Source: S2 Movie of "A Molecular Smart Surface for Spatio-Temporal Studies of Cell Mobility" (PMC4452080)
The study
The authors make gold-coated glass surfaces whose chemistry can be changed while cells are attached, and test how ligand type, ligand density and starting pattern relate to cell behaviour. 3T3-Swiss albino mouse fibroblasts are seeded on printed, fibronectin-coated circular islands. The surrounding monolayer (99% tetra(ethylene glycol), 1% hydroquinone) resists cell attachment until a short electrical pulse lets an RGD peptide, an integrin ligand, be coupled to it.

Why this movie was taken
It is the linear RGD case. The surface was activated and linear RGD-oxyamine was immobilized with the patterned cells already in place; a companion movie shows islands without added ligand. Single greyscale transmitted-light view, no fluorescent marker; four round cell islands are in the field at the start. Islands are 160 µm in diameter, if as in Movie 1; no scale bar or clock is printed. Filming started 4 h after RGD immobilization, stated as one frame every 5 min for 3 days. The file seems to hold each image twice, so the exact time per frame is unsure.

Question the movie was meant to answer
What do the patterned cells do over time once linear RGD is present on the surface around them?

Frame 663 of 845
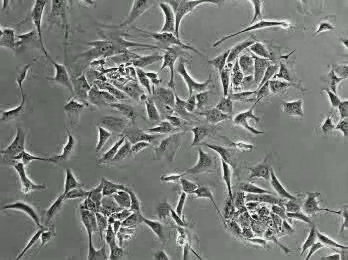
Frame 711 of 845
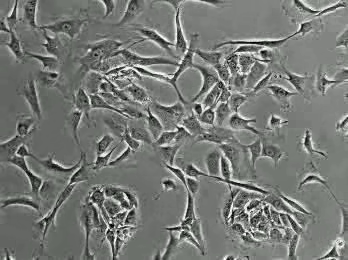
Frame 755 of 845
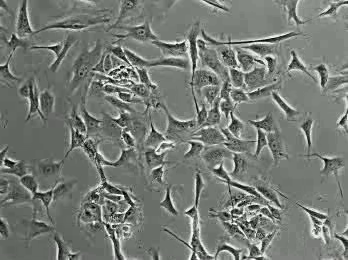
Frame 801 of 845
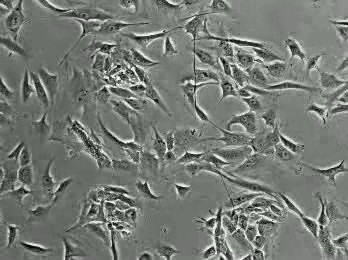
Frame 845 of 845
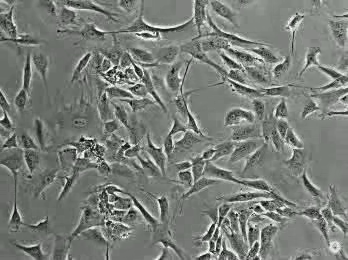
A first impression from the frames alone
A granular cord appears abruptly from a compacted colony, carries tension, then recoils as a lasting granular body. Seen: the lower left colony is separate from the cells above at frame 711. By 724 a granular stalk joins them (earlier notes place its appearance within one saved image, near 721). It is a straight cord at 748-755, gone from the colony by 772, and a dark, granular, elongated body lies with the upper cells at 796-845. Established: living fibroblasts recoil when an anchor breaks, and dead or dying cells can look granular and refractile. Inference: contractile cells outside may have pulled core material (stacked living cells, dying cells or matrix-bound remains) out of the crowded colony. If so, some material leaves by being dragged rather than by crawling. Its identity is unknown, and the sudden appearance is not explained by ordinary protrusion.

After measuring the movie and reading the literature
Granular material appears, is bundled, then breaks
In one event in one movie, granular material of unknown origin appeared between two groups of fibroblasts within one recorded image, narrowed into a straight cord, broke, and stayed with the upper cells.

This rests on one event, at one of four islands in one of three movies. The decisive tests of origin cannot be run: the material's arrival was not seen, no shadow preceded it, and there is no viability or matrix label.

Until frame 719 the lower left colony and the cells above it are separated by clear ground. One saved image later a thin granular veil fills the gap and a separate dark rod lies across the upper cells. Texture doubles in the gap (4.8 to 10.4) and triples at the rod (4.0 to 12.2). The material spans about 110 um at once, on an inferred scale. It therefore did not begin as a cord growing from the colony. By size alone the arrival is not exceptional; moving cells often give larger changes.

The veil then narrows to two strands and to one dark cord by about 743-747. The cord stays straight until 765 and is gone from the gap at 767, and a granular body remains with the upper cells to the end. Tension is plausible but unmeasured. Recoil is not confirmed: the upper body moves 0.2 px at the break, less than in the step before.

The colony shows no detectable loss at arrival. A control with the real objects overlaid on the colony shows that loss of the rod would probably be detected, while loss of the thin veil might not. Dragging from the core is therefore disfavoured (about 10%) but not excluded. A tethered flap out of focus is about 18%; the colony-top texture had been declining beforehand, which is the main evidence for it. I favour loose debris or matrix that settled and was bundled by contractile fibroblasts, at about 65%. A whole-field disturbance one image earlier is weak support, because similar jumps occur without a comparable arrival in the views inspected.

No repeat was found in two other movies as sampled; the control has no outside cells and is a poor test. The source paper does not mention the event in the passages read, and Figs 2, 3, 6, 7 and S2 Fig do not show it. Fibroblasts towing fibronectin across a gap is known (PMC4799373). What is left is one unlabelled instance, of low interest. Uncompressed images with a focal series and viability and fibronectin labels would settle the source.

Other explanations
1. A flap of dead material or matrix tethered to the colony, out of focus, that fell into view. For: colony-top texture falls 21.1 to 17.2 over 701-717, and the lower end is attached in the first image. Against: no blur in the gap, though this equally fails to support settling; the decline also fits cells spreading. About 18%.

2. Material dragged from the colony core by outside cells. For: the lower end sits on the granular colony rim, and a thin veil could leave without a measurable texture loss. Against: rod and veil appear together up to ~110 um away in one step, before any cord, and no rod-sized loss is seen. About 10%.

3. Living protrusion or chain of spread cells. For: cell bridges and tails are common, and large one-step texture gains are usually living cells. Against: granular, no leading edge, complete in one step. About 5%.

4. Splice or compression artefact. For: the jump at 719. Against: neighbouring cells are continuous and the material evolves over more than 60 saved images. About 2%.

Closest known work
Nearest opened: PMC4799373 (keyword passages). Fibroblasts at a wound edge tow, remodel and extend existing fibronectin fibres into a gap. Same: fibroblasts move acellular material across a gap. Differs: 3D collagen microtissue and labelled fibronectin; here an unidentified sheet arrives suddenly. What is left as new: one unlabelled case in which a ~100 um granular body appears, is bundled, breaks and is retained.

PMC3090403 (keyword passages): cells reorganize adsorbed fibronectin on alkanethiol monolayers on gold. Same: surface class and cell-driven movement of a protein layer. Differs: fibrils at adhesions, not a large body.

PMC6695441 (listing only): ordinary tissue cell lines can engulf cells. Differs: engulfment, not bundling.

PMC5668372 (listing only): platelets pull fibrin hand over hand. Differs in cell and matrix.

Eight title-and-abstract searches found no exact match; that is a limited search.

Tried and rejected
Abrupt-texture detector in three movies: finds cell moves and divisions; 721 is not an outlier. Linking arrivals to whole-field jumps: unclear, since new texture in open ground at 543-545 (313 px) and 553 (292 px) exceeds 721 (132 px), and in the inspected views at 545 and 553 it is moving cells. Donor loss at the lower right colony, whose right flank separated in the same images: 17.44 to 17.24, no clear loss. Drifting shadow: none. Stage shift of 1 px or more, or near-duplicate kept frames: none. Recoil of the upper body: none measurable. Cyclic-RGD bridges as repeats: retraction tails.

